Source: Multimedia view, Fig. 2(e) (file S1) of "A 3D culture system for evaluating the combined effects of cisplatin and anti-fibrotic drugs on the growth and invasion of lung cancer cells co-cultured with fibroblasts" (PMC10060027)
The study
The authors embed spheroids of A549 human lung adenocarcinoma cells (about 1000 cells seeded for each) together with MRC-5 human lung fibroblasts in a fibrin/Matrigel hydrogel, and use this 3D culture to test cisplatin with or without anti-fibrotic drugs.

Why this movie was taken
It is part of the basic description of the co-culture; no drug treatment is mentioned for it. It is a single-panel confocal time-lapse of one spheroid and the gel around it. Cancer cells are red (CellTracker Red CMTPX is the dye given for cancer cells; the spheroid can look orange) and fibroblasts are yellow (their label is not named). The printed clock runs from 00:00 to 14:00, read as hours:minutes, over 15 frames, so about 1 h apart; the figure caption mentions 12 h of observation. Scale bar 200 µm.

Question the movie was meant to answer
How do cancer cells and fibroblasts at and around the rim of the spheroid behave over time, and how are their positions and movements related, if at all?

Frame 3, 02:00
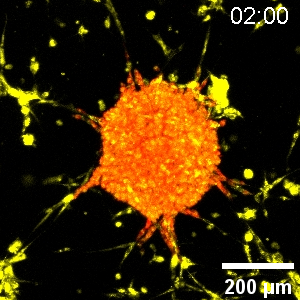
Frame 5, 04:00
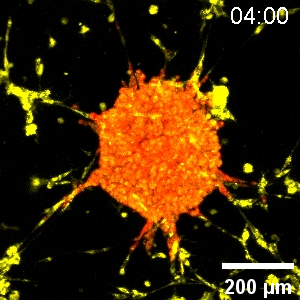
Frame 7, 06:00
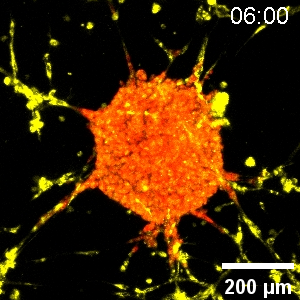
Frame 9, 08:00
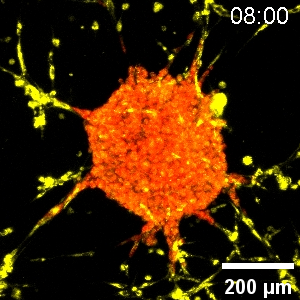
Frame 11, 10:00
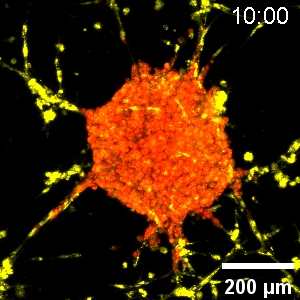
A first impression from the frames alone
Compact fibroblast clusters may cap invasion, while thin fibroblast lines carry it. Seen: two cancer-cell tips advance beside fibroblast processes until about 02:00-04:00. They give way to one tapered wedge that meets the fibroblasts end to end at 06:00-07:00. The wedge shortens as the cluster comes in, and by 10:00-14:00 the fibroblasts sit at a blunt rim corner with no long cancer strand. The upper-right rim cluster also has no long strand growing through it, whereas the longest strands lie on thin fibroblast lines. Inference: fibroblast arrangement could set the outcome. A contractile multicellular group would pull the strand and rim together and close the path, while a single extended process would leave a usable track. This differs from the notes' simpler reading that the coupling is loose. Only a few sites support it.

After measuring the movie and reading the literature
Incoming fibroblast clump carries one cancer strand back
At one place on one lung-cancer spheroid, a finger of cancer cells met an incoming clump of fibroblasts and was carried back to a stub, but another finger grew past a smaller clump and a third on a thin fibroblast line stopped growing, so the shape of the fibroblast group does not by itself predict the outcome.

Fibroblasts often lead cancer cells out of a spheroid. The first reader proposed that their arrangement decides the outcome: compact groups cap invasion, thin lines carry it. The tests needed for cause (force or bead tracking, myosin inhibition, z-stacks, other spheroids) cannot be run here, and the two tests across sites that could be run did not support a rule.

The event on the left flank is real, at one site. Two cancer tips run beside fibroblast processes and become one wedge ending where a fibroblast process begins. The wedge peaks at 69 µm beyond the rim at 07:00 and is 19 µm at 14:00. Until 07:00 the tip advanced 64 µm while the fibroblast hub approached by 47 µm. Afterwards the tip came back 47 µm and the hub moved in 56 µm, with the rim almost still. Rim growth and image drift do not explain this.

The arrangement rule is not supported. Both large clusters lack a long strand, but the upper-right site never had one. One of three compact groups is passed: the bottom strand grows beside and beyond it to 176 µm. It is the smallest group, so size could matter. A thin-line finger at lower right stalls, from 103 to 72 µm. The longest strand, lower left, runs on a thin line but towards a multicellular cluster. Compact fibroblast area did not predict strand length; thin-fibroblast area correlated late but not early.

I then tested my own alternative, that the direction of fibroblast motion sets the outcome. At seven sites the trend has the expected sign but is not significant (rho 0.56-0.61, p 0.17-0.21) and falls to 0.29-0.37 without the left site. Of two sites with a clearly inward partner, only one reversed. Four of five free cells moved inwards late in the movie, while other strands still grew, so gel shrinkage alone is not enough either.

What remains is narrow. One strand was carried back as the fibroblast group at its tip moved in; whether the group pulled, pushed, followed or moved with the gel is unknown, and saturated yellow could hide cancer cells.

The paper crops only the lower-left site, as fibroblast-led invasion, and reports strong gel shrinkage that could mask invasion. Contractile fibroblast capsules are known, and fibroblast aggregates can promote branching. The reversal is an unreported single example of a known kind.

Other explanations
(1) Compact groups cap, thin lines carry (about 15% as a general rule). For: 2 of 2 large clusters lack a long strand. Against: 1 of 3 compact groups is passed; one thin-line finger stalls; compact-fibroblast area does not predict final length in 24 angular bins (rho 0.07, p 0.74 early; 0.07, p 0.76 late). Thin-fibroblast area correlates late (rho 0.54, p 0.006), which favours the first reader, but not early (0.32, p 0.13), so it may follow from fibroblasts lying on strands; all-fibroblast area also correlates late (0.44, p 0.03). Bins are not independent and about ten tests were run. A size threshold is not excluded. (2) Direction of fibroblast motion sets the outcome at all sites (about 20%): trend only, see a check. (3) Cancer cells retreat or lose leader behaviour on their own, with the cluster following (about 15%): timing and position cannot separate follower from driver. (4) Projection, focus or colour artefact (about 10%): 20 µm z-steps with maximum projection in the paper's spheroid protocol (not stated for this movie); saturated yellow hides red; the lower early tip dims before it goes. Against: the wedge follows a smooth path. (5) Rim growth swallowing the wedge: contributes in f1-8 (31 µm), rejected after f8 (3 µm).

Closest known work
Nearest: PMC10060027 (source, passages opened): fibroblast-led invasion in this movie and bulk gel contraction by the same cells. Left as new: only the local, time-resolved reversal of 1 strand as a fibroblast group comes in. PMC10618488 (passages opened): contractile CAF capsules compress cancer clusters; a ring, not a group meeting a strand end to end. PMC10805323 (passages opened): dispersed and aggregated fibroblasts both induce epithelial branching through contractility, against aggregates being intrinsically inhibitory; mammary, not invasion. PMC13415527 (passages opened): fibroblast clusters form on and penetrate spheroids; like the upper-right cluster, no invading strands treated. PMC8375131 (passages opened): cancer chains follow a fibroblast; cites fibroblasts pulling tumour cells by E-/N-cadherin. PMC4116160 (passages opened): fibroblast alpha11 raises gel contraction and A549 invasion, so contraction and invasion can rise together. PMC8764094 (not opened, abstract opening): fibroblasts uncage tumour cells.

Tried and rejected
Direction-of-motion rule across 7 sites: trend, not significant, and weaker without the left site. Partner choice was by eye after seeing the movie; the lower-left and upper-right strand body tracks have low scores (0.51, 0.57), and the lower-left distal cluster could not be tracked near the image edge, so its outward motion is judged by eye. Two free cells failed on retracking in a check (score 0); their earlier tracks from a check were used, one with a minimum score of 0.62. Gel drift alone: rejected, strands grow where free cells move in. Rim growth after f8 and image drift: too small in x for the left tip. Compact or total fibroblast area as an early predictor: none. Per-sector tips at 252 and 280 degrees mix neighbouring sites and were not used. First script failed on an import.

